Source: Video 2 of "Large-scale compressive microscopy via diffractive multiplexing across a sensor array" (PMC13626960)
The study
The authors build a microscope with 48 sensors and a diffractive element that overlays 15 shifted copies of the sample image; a computer then separates them into one gap-free image. They test it on freely moving C. elegans.

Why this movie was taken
It is the structural-imaging test. Starved young adult wild-type (N2) hermaphrodites crawl in a 2 cm × 2 cm × 70 µm chip of 200 µm wide pillars, 300 µm centre to centre. Contrast is dark-field (scattered green light), with no fluorescent label. Static background, including the pillars, was subtracted before reconstruction. The large left panel shows the reconstruction, closely zoomed at the first frame and wide at the last; the full field is about 20.0 × 26.4 mm. The six right panels are close-ups of tracked worms 1 to 6, with box colours matching the left panel. Any red circle marks the posterior end of the gut. Recorded at 120 fps for 15 s; clock in seconds. No scale bar is visible in the frames supplied.

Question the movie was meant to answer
How do individual worms move and change posture over 15 s, and how well can they and structures inside them be followed?

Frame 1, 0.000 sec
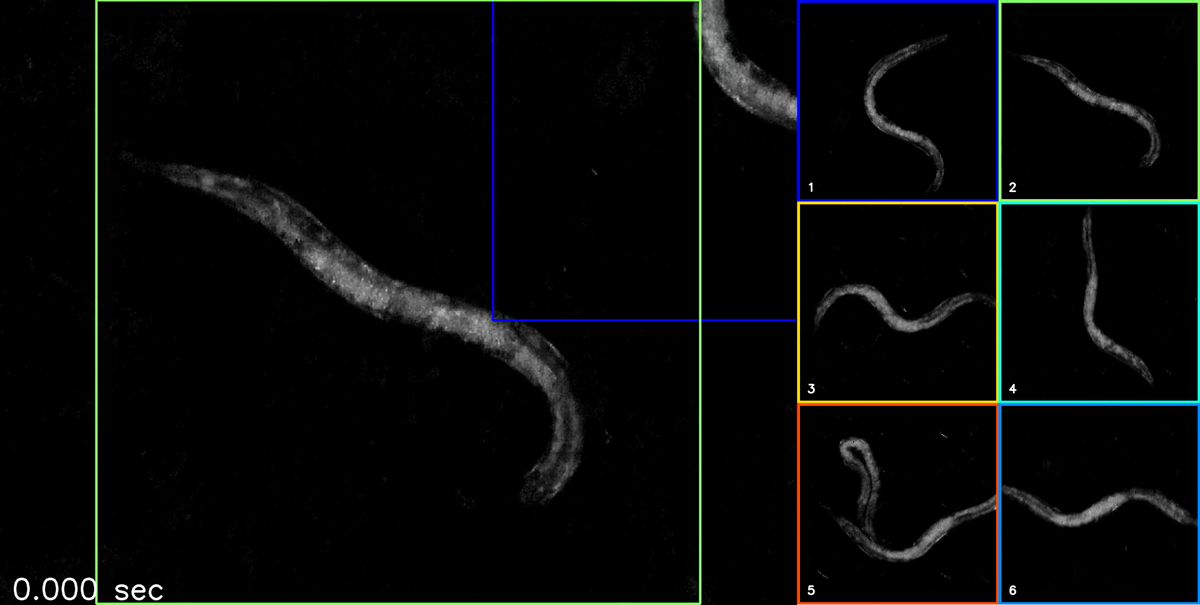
Each animal is a young adult hermaphrodite of *C. elegans*: a muscular tube under a flexible cuticle, kept stiff by internal pressure and enclosing the pharynx, gut and gonad. Work elsewhere shows that motor neurons contract body-wall muscle on one side while relaxing the other, and that stretch feedback helps pass each bend along the body. Pushing these bends against a surface, or here the pillars (removed by background subtraction), turns undulation into crawling. Food deprivation generally promotes searching, so these starved worms should explore. The movie tests whether each worm's posture, and landmarks such as the posterior gut, can be followed for 15 s.

Worm 2 holds a shallow S through its trunk and a deeper bend near its blunter end, probably the head; the finely tapered opposite end is probably the tail. Its mid-body scatters most, with bright specks that fit lipid droplets and lysosome-related granules in intestinal cells, so starvation has not emptied the gut of scattering material. Dimmer areas beside this core may be gonad. Worms 3 and 6 show alternating bends typical of crawling, worm 1 curves more deeply, and worm 4 is straighter. Panel 5 holds two touching or overlapping bodies, one sharply hooked at its end. One frame cannot yet show direction or speed.

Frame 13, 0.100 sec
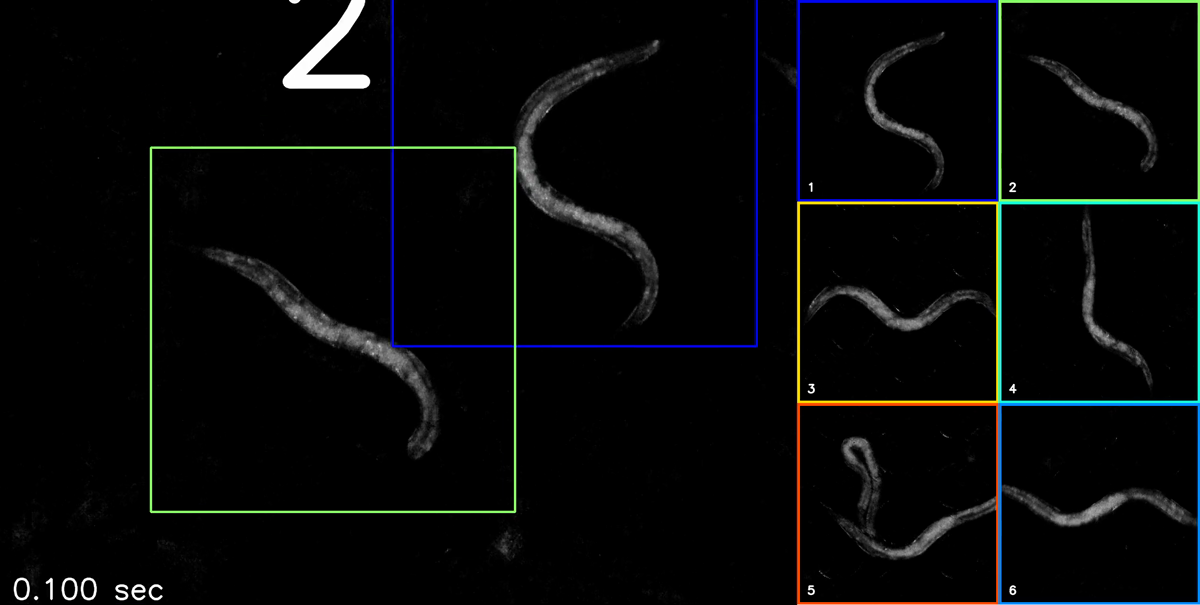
The worms are caught a small fraction of a stroke apart. *C. elegans* usually takes a second or more per crawling wave, so 0.1 s mainly shows which way a body starts to slide. The shrinkage in the main view is only zoom-out.

Worm 2 slips a few percent of its length along its own S: the tapered end draws in toward the trunk while the blunter end advances around its bend. That supports the head–tail guess and suggests forward crawling, probably with body-wall muscle passing the bends backward as the hidden pillars supply sideways resistance. Worm 3 changes posture most, its bends shifting toward the less visible end of the chain of curves that hooks downward, which straightens and lifts; its polarity is still unclear. Worm 4 shifts slightly toward its bent end, while worms 1 and 6 and the pair in panel 5 barely change.

Worm 1, now fully in view, shows a bright core, probably gut, flanked by dimmer tissue.

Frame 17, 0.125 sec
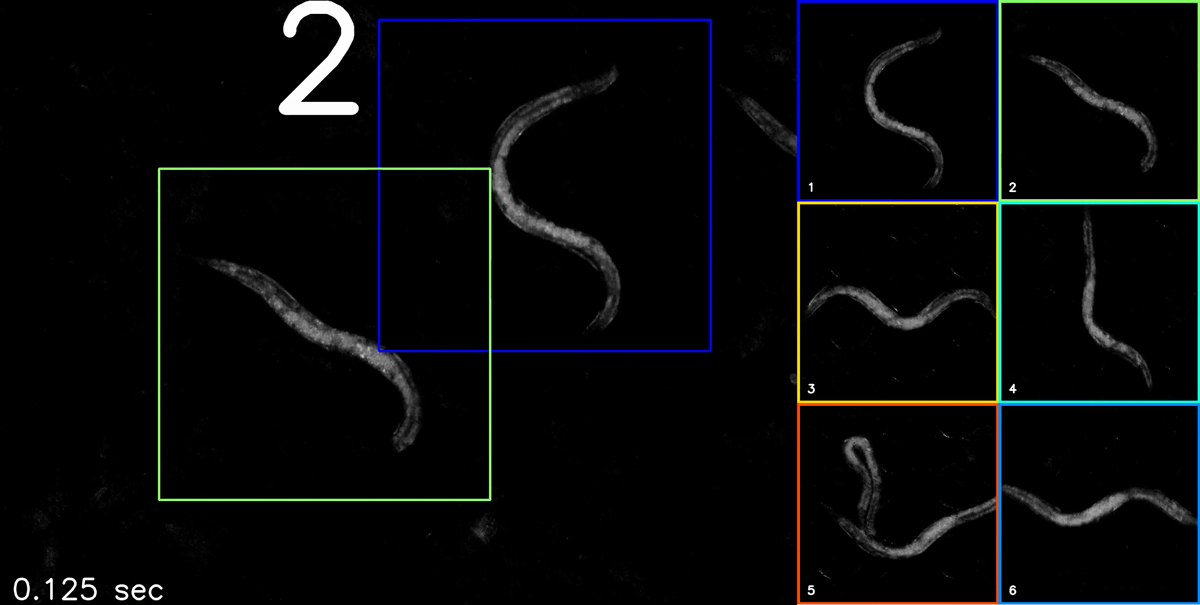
The worms' crawling waves barely advance in these 25 ms, a few hundredths or less of the second or so that a typical crawling cycle takes. Worm 2 keeps its S-shape, as do the pair in panel 5 and worms 4 and 6, so the earlier slip in worm 2 cannot be extended from this step. Held bends do not mean idle muscle: tension in the body wall, internal pressure and contact with the hidden pillars can hold a curve while the animal moves slowly. The upper end of worm 1 may swing very slightly inward, but the shift is too small to call a head movement, and its polarity remains uncertain.

The gut is more informative. Bright specks in worm 2's intestine and one along the inner edge of worm 1's upper bend keep their places within the body, so they are probably real granules or tissue boundaries that could serve as landmarks. Worm 1's granular core, probably intestine, fades toward both narrower ends, where less gut tissue would be expected.

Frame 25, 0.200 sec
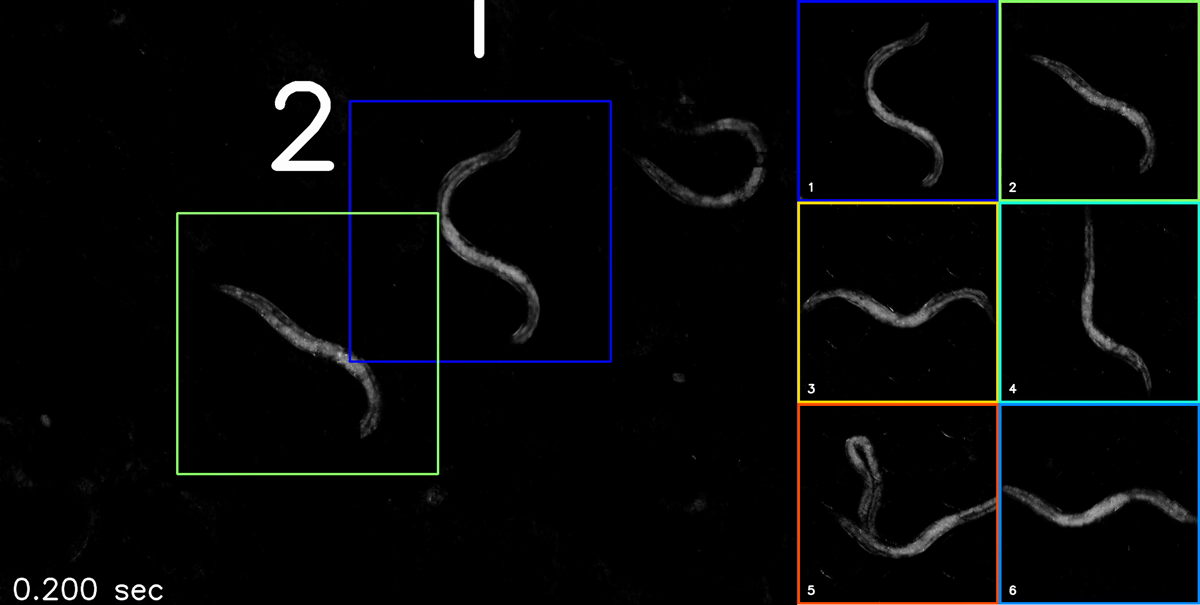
Worm 1 starts to crawl, sliding along its own S-shaped track with its lower end leading. Over 75 ms its bright gut moves through the upper bend, so the turning point between its two bends shifts by about 6% of body length toward the upper end, while the bends keep nearly the same places relative to each other. The thin upper end draws in and its tip angles away as the body pulls it, and the lower tip curls further round. This is therefore a slide of the whole body rather than a local swing of one end. Body-wall muscle is probably passing bends backward about as fast as the worm advances, with the hidden pillars resisting sideways slip. The lower end leads, but *C. elegans* also reverses, so this does not identify the head.

Worm 2 continues its slight slip toward the blunter end, which fits slow forward crawling. Worm 3's bend nearest one end flattens and shifts outward; worms 4 and 6 and the pair in panel 5 barely change.

An unlabelled worm beside worm 1, revealed by the zoom-out, is folded into a U. It may be wrapped around a hidden pillar or making a deep reorienting turn; this interval cannot distinguish them.

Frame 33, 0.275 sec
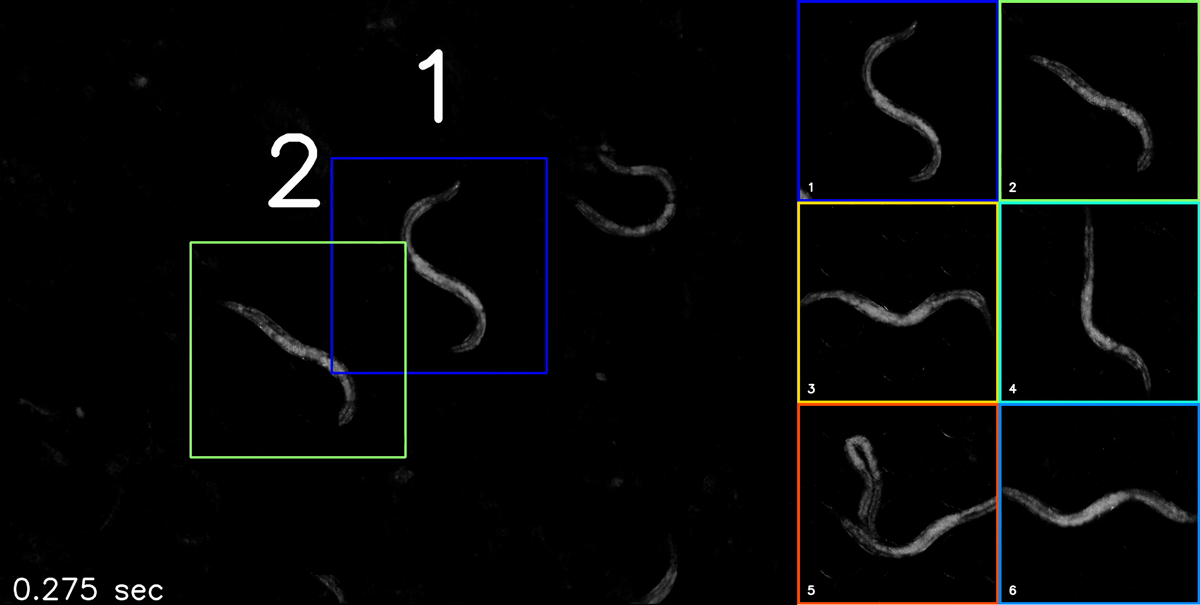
Worm 1 keeps crawling along its own curved track, lower end first. Measured against stationary debris, its two main bends stay almost in place while both ends move about 6% of body length in 75 ms: the lower end curls further around, and the thin upper end draws in toward the trunk. Muscle bends are probably travelling backward along the body about as fast as the animal advances, with the hidden pillars limiting sideways slip. If sustained, this would approach one body length per second, faster than the roughly 0.5 mm/s typical on agar but plausible here, because worms in a well-spaced post array elsewhere exceeded 1.3 mm/s (PMC2430527). Direction alone does not show which end is the head, since worms also run backward.

The neighbouring U-shaped worm also slides around a fixed bend: one end draws in while the other advances and hooks outward. Worm 3 keeps sliding as well, its bends moving a further 3–4% of body length toward the end that lifted at the start while its other end begins to hook down. Worm 2 slips slightly; worms 4 and 6 and the pair in panel 5 barely change.

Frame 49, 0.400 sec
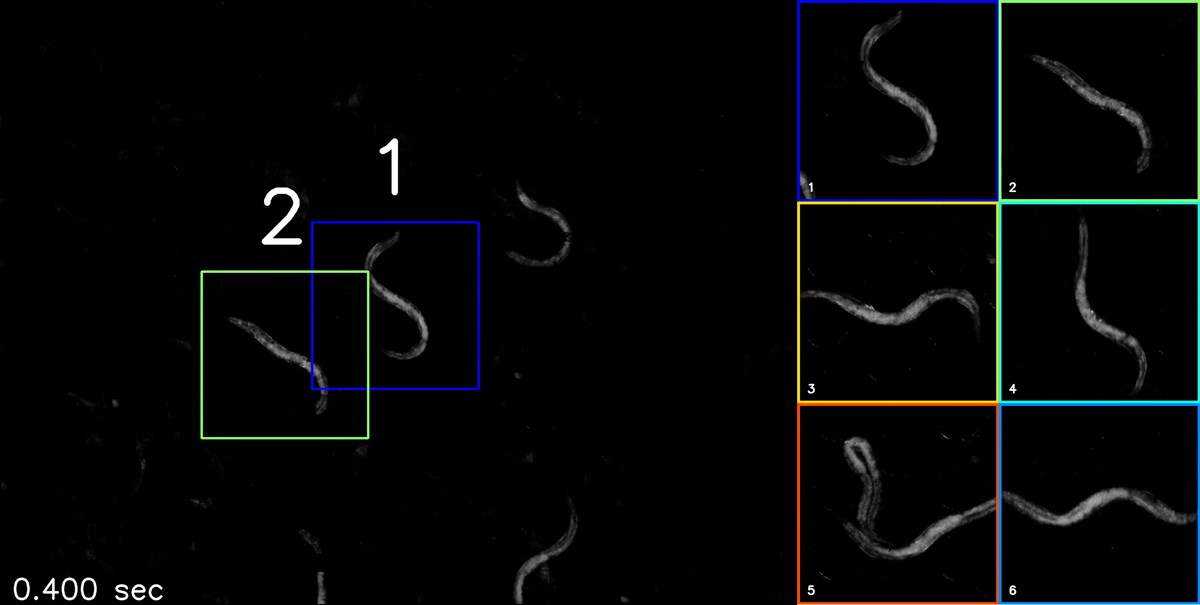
Worm 1 keeps crawling along its own track, so the fast slip seen earlier is sustained rather than a flick. Measured against slow-moving worm 2, its two bends stay nearly in place while the upper end draws in and the lower end curls further round, each by about a tenth of body length in 125 ms. Bends are therefore moving along the body, away from its leading lower end, almost as fast as it advances. The U-shaped worm likewise feeds its body around a fixed bend, its outward-hooked end leading.

Worm 6 now joins in, its bends starting to shift along the body. Worm 3 has been crawling since the start: against fixed specks in the chip it has advanced roughly 15% of its length in 0.4 s, with bends running away from the end that is now hooking downward, opposite the one that lifted at first. That makes this end the leader, settling its travel direction better than its anatomy, since reversals also occur.

Worm 4's lower end turns from splayed outward to curving inward as a new bend forms, probably one-sided muscle contraction starting the next wave. Worm 2 and the pair in panel 5 barely move.

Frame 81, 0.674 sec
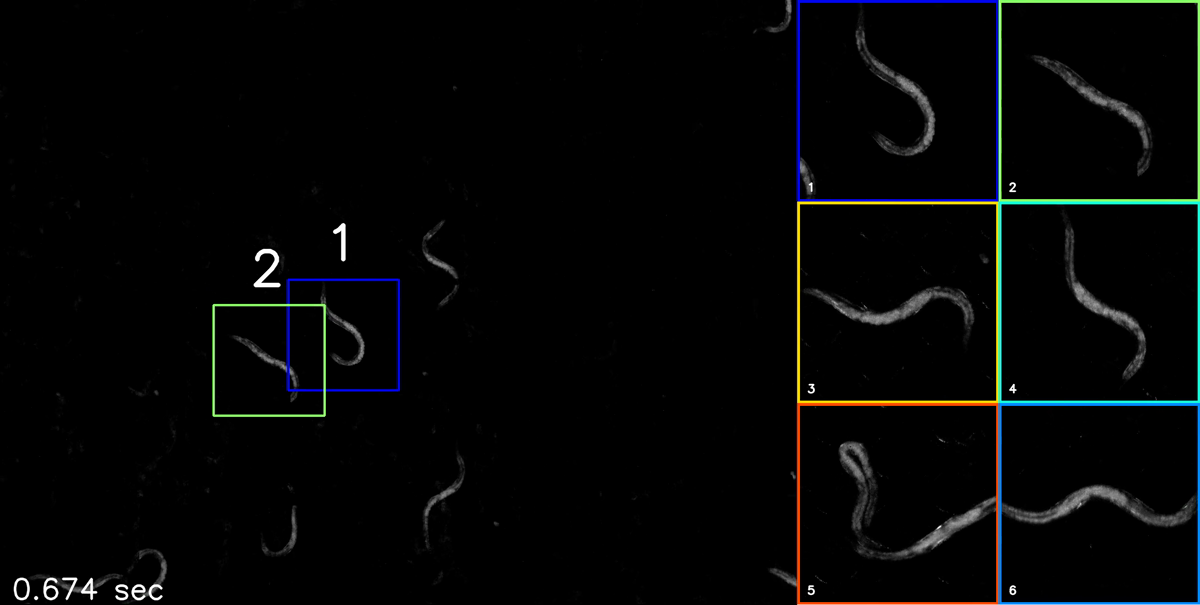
Worm 1 advances, then nearly stops. By about 0.5 s its thin upper end loses its hook and draws in while the lower end curls further round; both then hold almost still to 0.674 s, so the earlier speed of nearly one body length per second was a burst. Body-wall muscle may be holding that curve, or a hidden pillar may be resisting it; the pause cannot separate these.

Its U-shaped neighbour opens into an S, also mostly by about 0.5 s. The upper end advances roughly a fifth of body length and turns into a new bend, while the lower end draws in around a fixed bend. The U now looks like a passing stage of crawling rather than a sustained reorienting turn.

Worm 3 keeps sliding toward its hooked end, and worm 4 deepens its new lower bend. In panel 5 one body pulls its projecting end back toward the contact point, apparently crawling past the hooked worm. Worm 6's bends shift slightly; worm 2 barely moves.

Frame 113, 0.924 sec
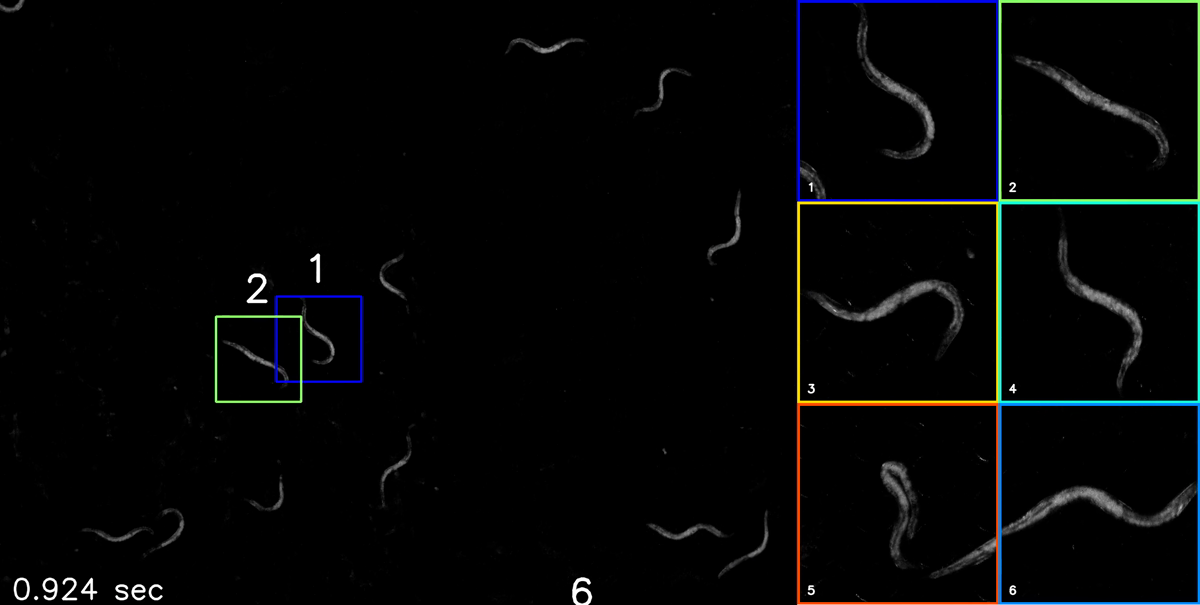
The touching worms in panel 5 part, because only one of them crawls. Measured against nearby debris, the hooked worm stays in place while its partner slides away along its own body line, tapered end last, leaving a gap where they met. The hairpin loop is too tight to wrap a 200 µm pillar. Body-wall muscle probably holds this deep bend, as in a turn, though its two arms could also be wedged in a gap between pillars.

Worm 3 crawls steadily toward its hooked end: its crest stays nearly fixed in the chip while the hook lengthens and the other end draws in by about a tenth of body length. Worm 4 also extends its lower end as its upper end draws in.

Worm 2 now straightens, its two ends moving apart. Its tapered tip pushes outward and its remaining bend shifts toward the blunter end, which weakens the earlier forward-crawling reading and may mark a reversal. Worm 1's lower end uncurls slightly, so its pause may be turning into a small backward slip.

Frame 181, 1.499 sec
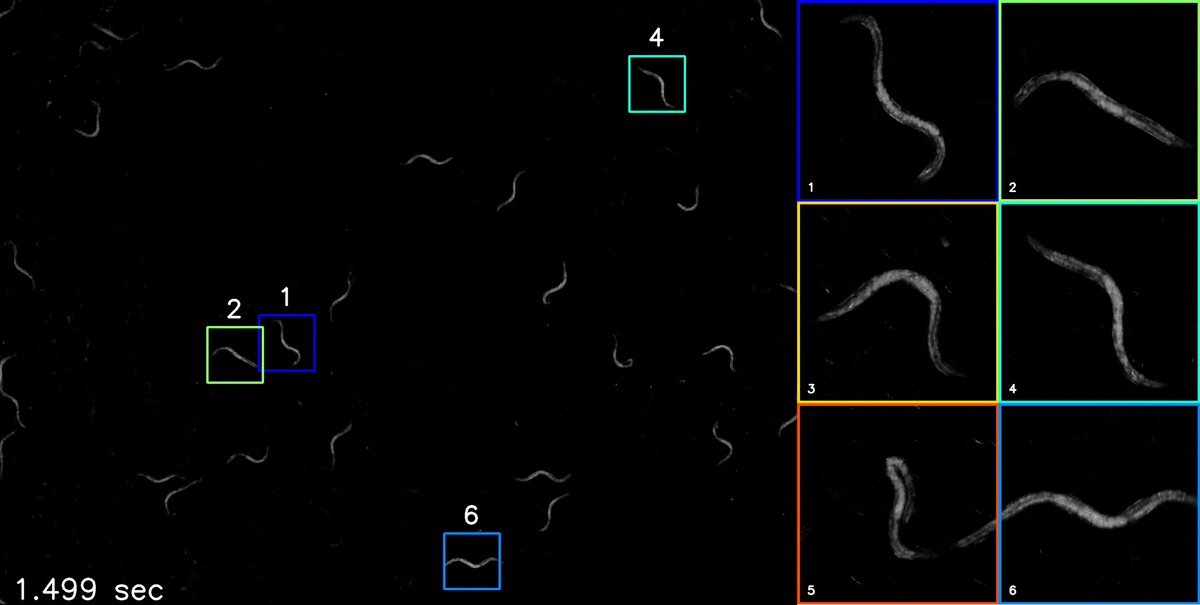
Worms 1 and 2 have both changed direction, with bends now starting at the opposite end of each body from before. Worm 2 is almost straight by about 1.1 s as its old bend runs out at the blunter end. A new bend then forms at the tapered end and moves into the trunk, while the worm pulls away from worm 1 by about a fifth of body length. This strengthens the reversal reading, unless the tapered end is really the head. Worm 1's lower end uncurls while its upper end reaches out and hooks, so its pause has become backtracking. In other work, backward crawling switches drive from B-type to A-type motor neurons; which of worm 1's two directions is forward remains unresolved.

Worms 3 and 4 keep crawling lower end first, each tip now flaring into a new bend. Worm 6's bends shift about a fifth of body length away from its right-hand end, probably the leading one. The hooked worm in panel 5 keeps its hairpin, but its free end extends and turns toward its departing partner, so it is not immobile.

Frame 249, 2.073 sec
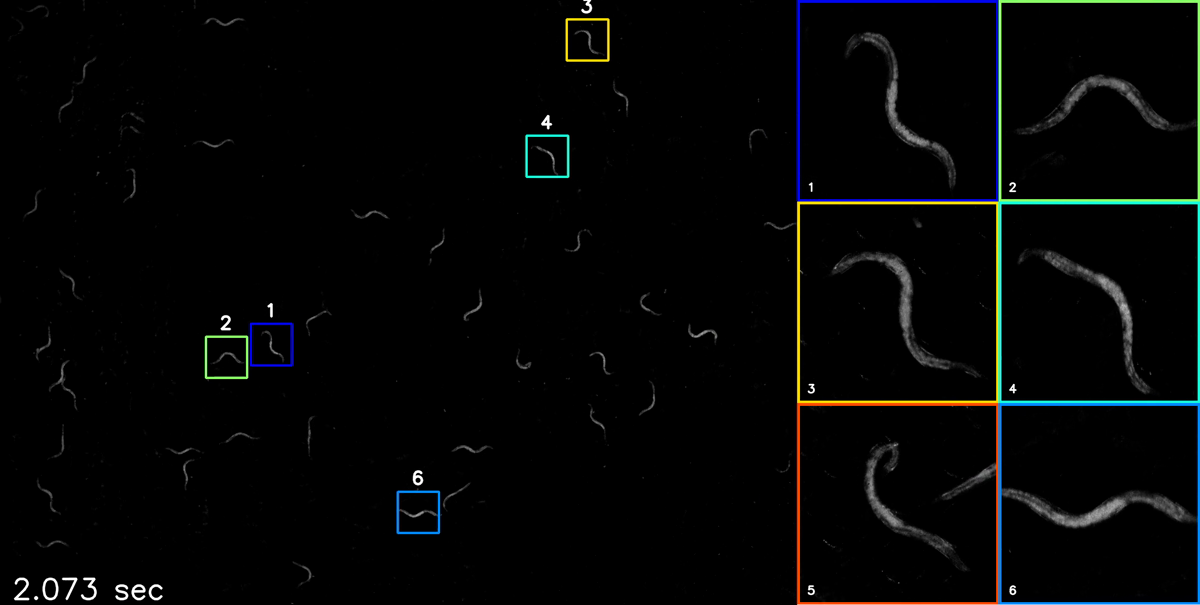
The hooked worm in panel 5 is escaping its hairpin by crawling out of it, free end first. From about 1.7 s its free end extends by roughly a fifth of body length, while the folded arm shortens to a small curl and the trunk relaxes into a broad C. The deep bend is thus running off the trailing end, probably as muscle contraction passes along one side. This weakens the wedged-between-pillars explanation and fits a deep turn or a change of direction, though without head and tail we cannot tell which.

Worms 1 and 2 sustain their new directions. Worm 2's bend moves from near its tapered end to mid-body as it draws further from worm 1, whose lower end uncurls and trails while its upper hook deepens.

Worm 6's bends shift about a quarter of a wavelength toward its left end, implying roughly 2 s per crawling cycle. Worm 3 keeps advancing lower end first, its trailing arm shortening and curling; worm 4's lower flare straightens.

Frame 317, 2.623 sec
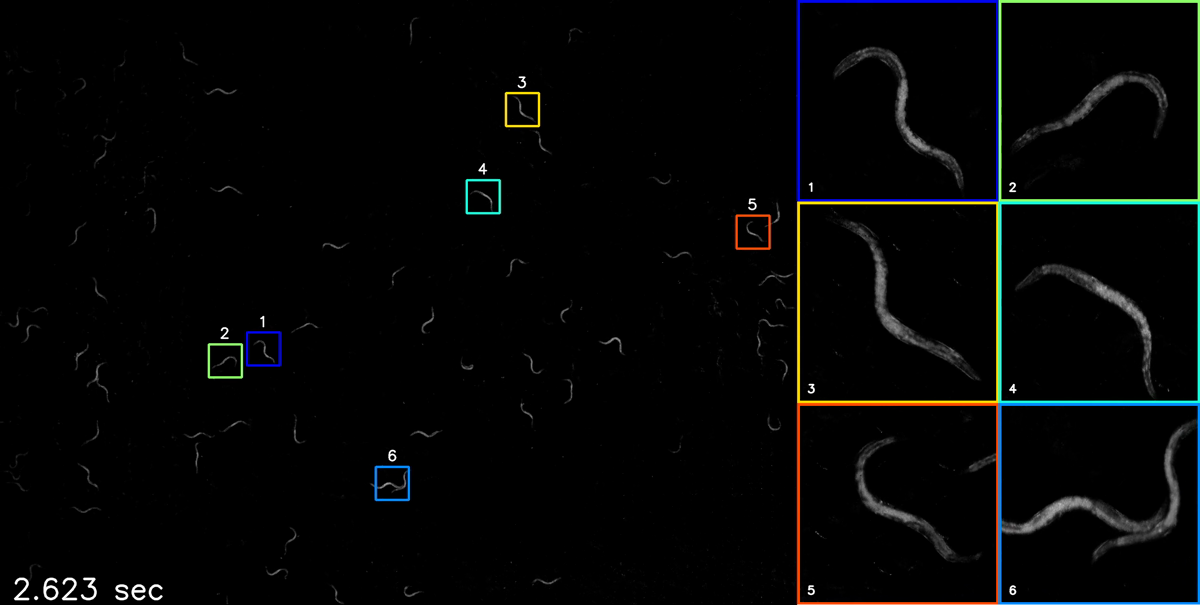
The hairpin worm in panel 5 gets free in two phases. Its curl shrinks slowly until about 2.4 s as the free end pulls ahead, then opens within about 25 ms, leaving the former hook pointing outward at the trailing end. This is far faster than a crawling wave, so stored elastic strain was probably released as the tip slipped off a pillar or its own body; an active flick is also possible. A caught tip therefore remains a possible reason for the long-held hook.

Worm 2's reversed bend has now run from trunk into the trailing end, which hooks downward, completing the tailward sweep expected for its current direction. Worm 3 keeps advancing lower end first as its trailing bend opens out. Worm 4 has changed direction: measured against fixed specks, its lower tip draws back while its upper end advances and bends, a slide of roughly 15% of body length, and its trunk bend shifts toward the lower end. Worm 1 changes little.

A second worm slides its end along and past worm 6's right, leading end from about 2.2 s, its tip bending on contact. Worm 6's bends then slow almost to a stop relative to its body. The apparent jump of worm 6 is only its panel re-centring.

